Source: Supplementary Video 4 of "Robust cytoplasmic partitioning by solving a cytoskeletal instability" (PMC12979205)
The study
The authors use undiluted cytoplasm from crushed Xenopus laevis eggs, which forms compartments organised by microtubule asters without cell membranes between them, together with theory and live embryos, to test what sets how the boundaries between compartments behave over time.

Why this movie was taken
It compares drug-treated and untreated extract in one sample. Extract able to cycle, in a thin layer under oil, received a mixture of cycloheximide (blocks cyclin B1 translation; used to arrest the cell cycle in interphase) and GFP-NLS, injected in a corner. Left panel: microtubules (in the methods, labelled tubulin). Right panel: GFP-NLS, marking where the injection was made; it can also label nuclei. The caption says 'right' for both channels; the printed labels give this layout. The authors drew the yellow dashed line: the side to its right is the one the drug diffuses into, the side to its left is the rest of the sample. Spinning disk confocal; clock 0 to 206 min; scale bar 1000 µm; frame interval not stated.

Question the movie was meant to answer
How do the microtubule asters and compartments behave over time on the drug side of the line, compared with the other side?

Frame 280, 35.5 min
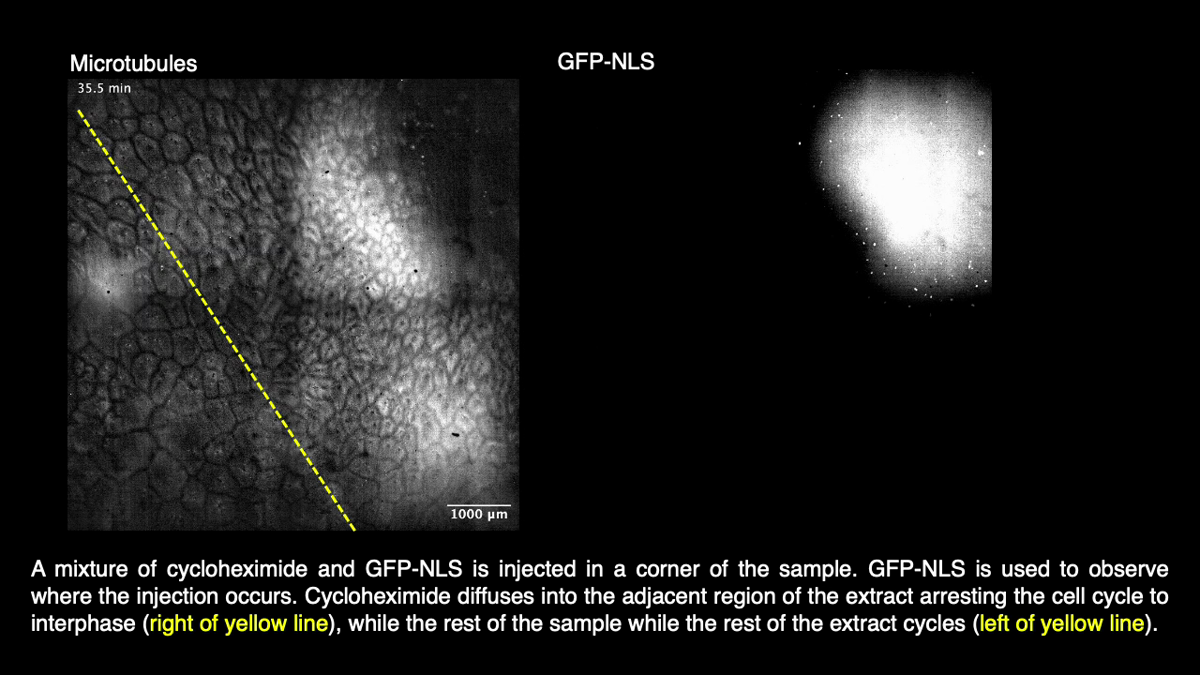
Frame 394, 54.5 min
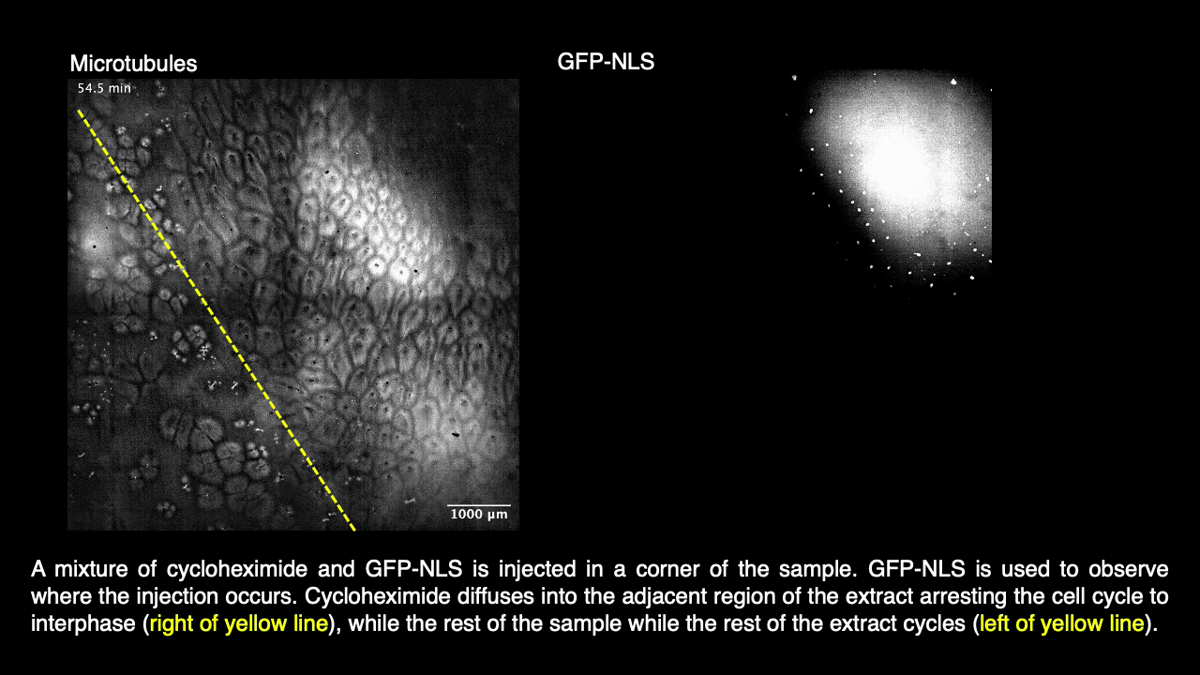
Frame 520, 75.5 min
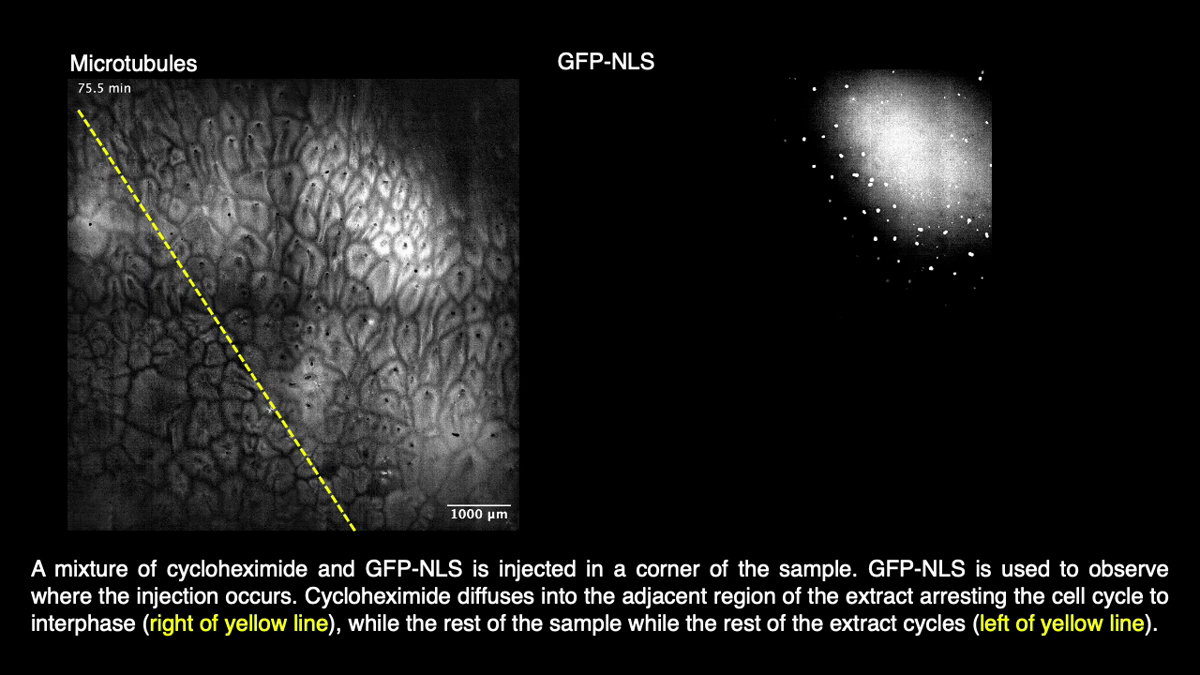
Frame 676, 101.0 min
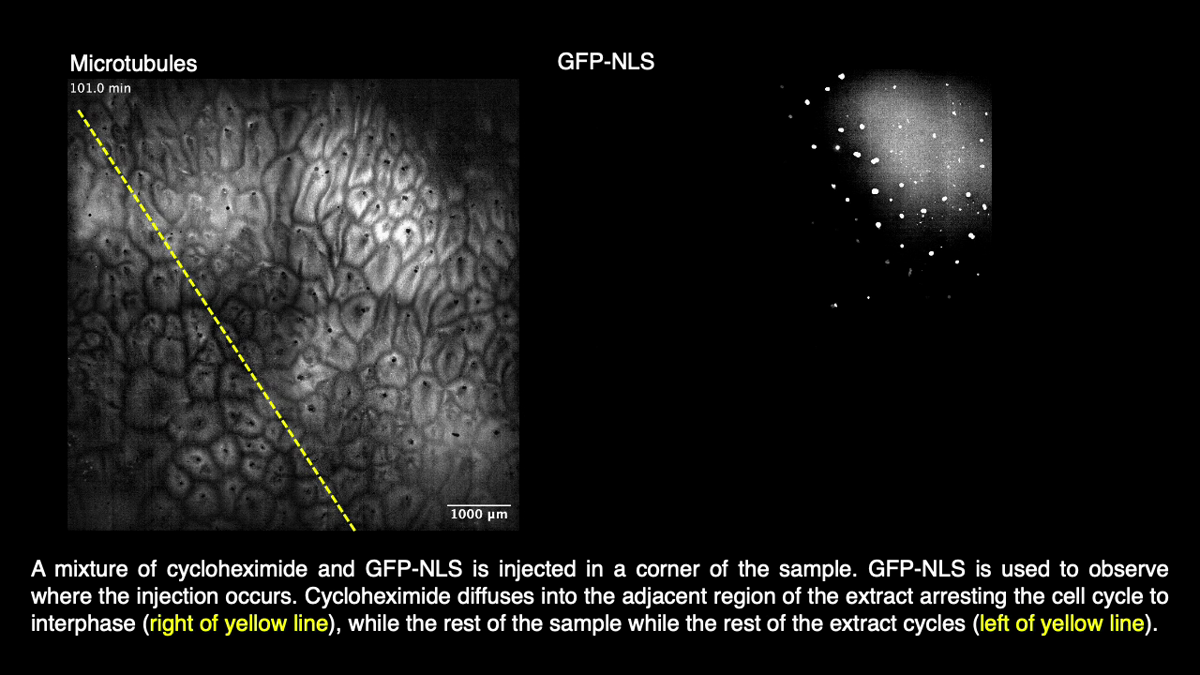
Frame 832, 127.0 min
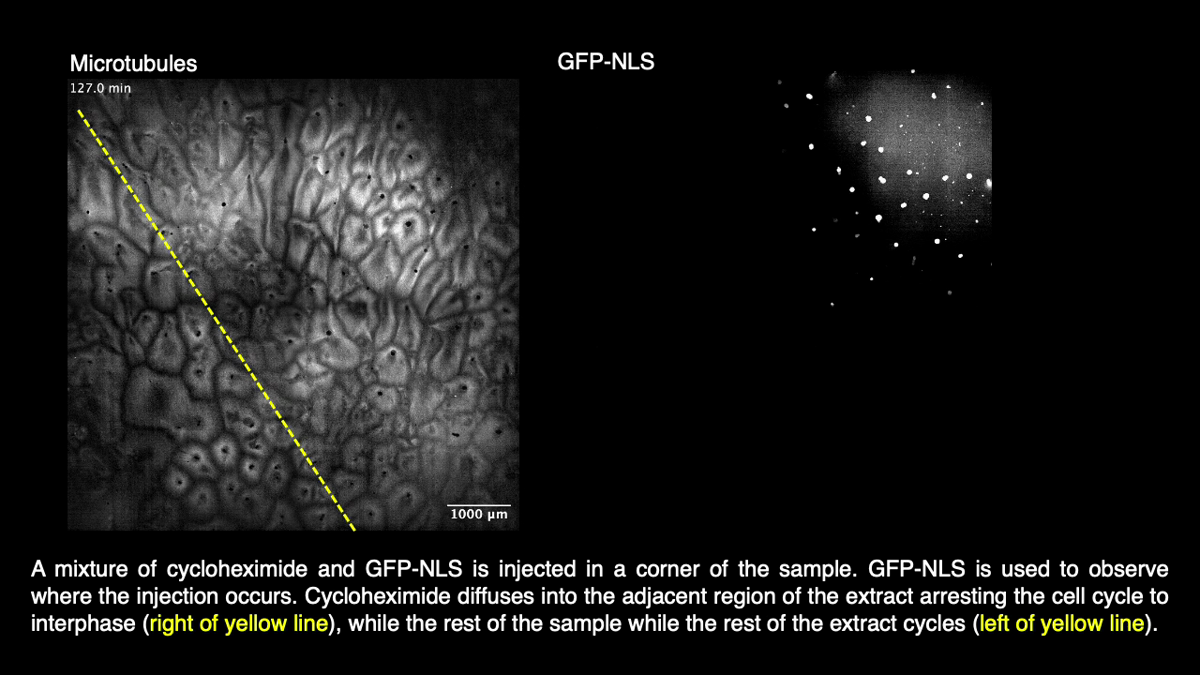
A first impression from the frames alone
Early merging is clearest at the edge of the drugged zone, not near the injection. Seen: from about 65 to 95 min several dark nuclear centres share one tubulin-rich area here with faint seams, and two of them come together. Many asters closer to the injection keep crisp borders over the same period, despite presumably earlier and higher drug exposure. If interphase duration alone set border loss, the zone arrested longest should merge first. Inference: intermediate Cdk1 activity in a region that almost entered the second mitosis might weaken borders without rebuilding them. Local aster density, shear or defocus are alternatives.

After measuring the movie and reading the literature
Aster merging is not confined to drug edge
In one sample of frog egg extract arrested by a locally injected drug, asters do merge near the edge of the drugged area, but at least four pairs of nuclei close to the injection also come together by 100 minutes, the first of them before the edge pair, so the edge is not clearly special.

What could not be tested comes first: this is one sample, there is no Cdk1 or border-protein readout, and no zone-by-zone fusion rate free of contrast bias could be made. The mechanism is therefore untested.

The merging itself is real. Inside the lower drug boundary, several nuclei share one tubulin patch, and one pair becomes a streak by 84 min and one body by 96 min. Some measurements favour the first reader. Compartment counts fall clearly only in this zone and the neighbouring mid-line zone. Seams between tracked neighbours at 58-76 min were lost in 7 of 14 pairs here, against 3 of 9 near the injection and 0 of 13 at lower right.

The claim that merging comes first at the edge does not hold. Four of four inspected events near the injection show nuclei coming into contact, in GFP-NLS and tubulin alike, at about 64-68, 75-84, 92 and 96-100 min. The first two precede or match the marginal pair. These events were selected, so they show existence, not rate. Tubulin-only tracking gives three convergences near the injection, three at lower right and one in the marginal zone, where it missed the pair seen by eye. Neighbours closing by 30% or more were 8 of 64 near the injection and 2 of 107 in the margin. Loss showed no robust trend with distance from the injection: six settings gave p 0.20-0.79, and the flow-corrected version reached p 0.051 in one window and 0.88 in another. The seam test changes order with the window. Border contrast was no higher near the injection at 60-65 min and slightly higher at 88 min.

The premise is also doubtful. The drug blocks the next mitosis, so aster age counts from the first mitosis, which was near-simultaneous and slightly later beside the injection. Exit time did not predict loss.

The best account is ordinary aster invasion with locally variable timing. Uniformly arrested extract (Video 5) is patchy too. The paper links invasion time to mass difference arising from uneven sperm density. Local crowding would fit, since the lower margin began most crowded, but lagged and spindle-density tests were null, so it stays inference. The paper's uniform drug titration looks graded, which is indirect evidence against a special middle dose.

The paper reports invasions right of the line without mapping them. A small margin effect is neither shown nor excluded.

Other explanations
1. Intermediate Cdk1 activity weakens margin borders (about 8%). For: M and MU, both near second-mitosis spindles seen at 54-82 min, show the only clear count losses; M leads the seam test at 58-76 min. Against: near-injection nuclei converge as early; the upper margin, also near the mitotic front, shows little loss; the paper's uniform cycloheximide titration looks graded, though it reports compartment area over cycles and not seam loss, so it is indirect (Fig. 2g). Untested: no Cdk1 or PRC1 readout.
2. Imaging bias as the main cause of the apparent edge effect (about 12%). For: tile shading, haze and the dark bolus; counts rise in arrested zones. Against: the M pair is real.
3. Flow or shear (about 5%). For: the near-injection box moves about 28 px (0.5 mm) in 34 min, M about 8 px, and flow could refill or bring nuclei together near the injection. Against: the slow-moving M pair also fuses. Flow may account for some near-injection convergence; this was not separated.

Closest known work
PMC12979205 (source, opened): nearest. Same fusion in arrested extract, with timing that varies with aster mass difference. Left over: only a possible, small and unreplicated excess at the margin. PMC12516129 (opened, keyword passages): interphase compartments, Aurora B-dependent borders, fusing acentrosomal foci; the passages read have no drug gradient. PMC8465277 (opened, keyword passages): review of compartment formation; same limit. PMC5207775, PMC7759381 (abstracts only) and PMC7755385, PMC7314552 (abstracts only): aster growth and movement, nuclei as mitotic pacemakers. Six searches returned nothing on border loss at a cycloheximide edge.

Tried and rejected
Spot detection picked up junctions and noise. Watershed counts depend on threshold and contrast; arrested zones apparently gain compartments. Optical flow placed one near-injection nucleus close to its hand-read position, the only such check. Tubulin tracking missed the M pair. The neighbour-pair seam test, added on re-check, has small surviving samples and false nuclei, and gives M first in one window and lower right first in another. GFP reaches only the injection side, so events are easier to detect there than in M; the tubulin-only counts are the fairer comparison, and they are small. Near the injection, haze hides seams before about 58-60 min, so seam loss could not be dated there as in M. Blocks are neighbours in one sample, so p values are optimistic. Repeated stills precede clock 0.

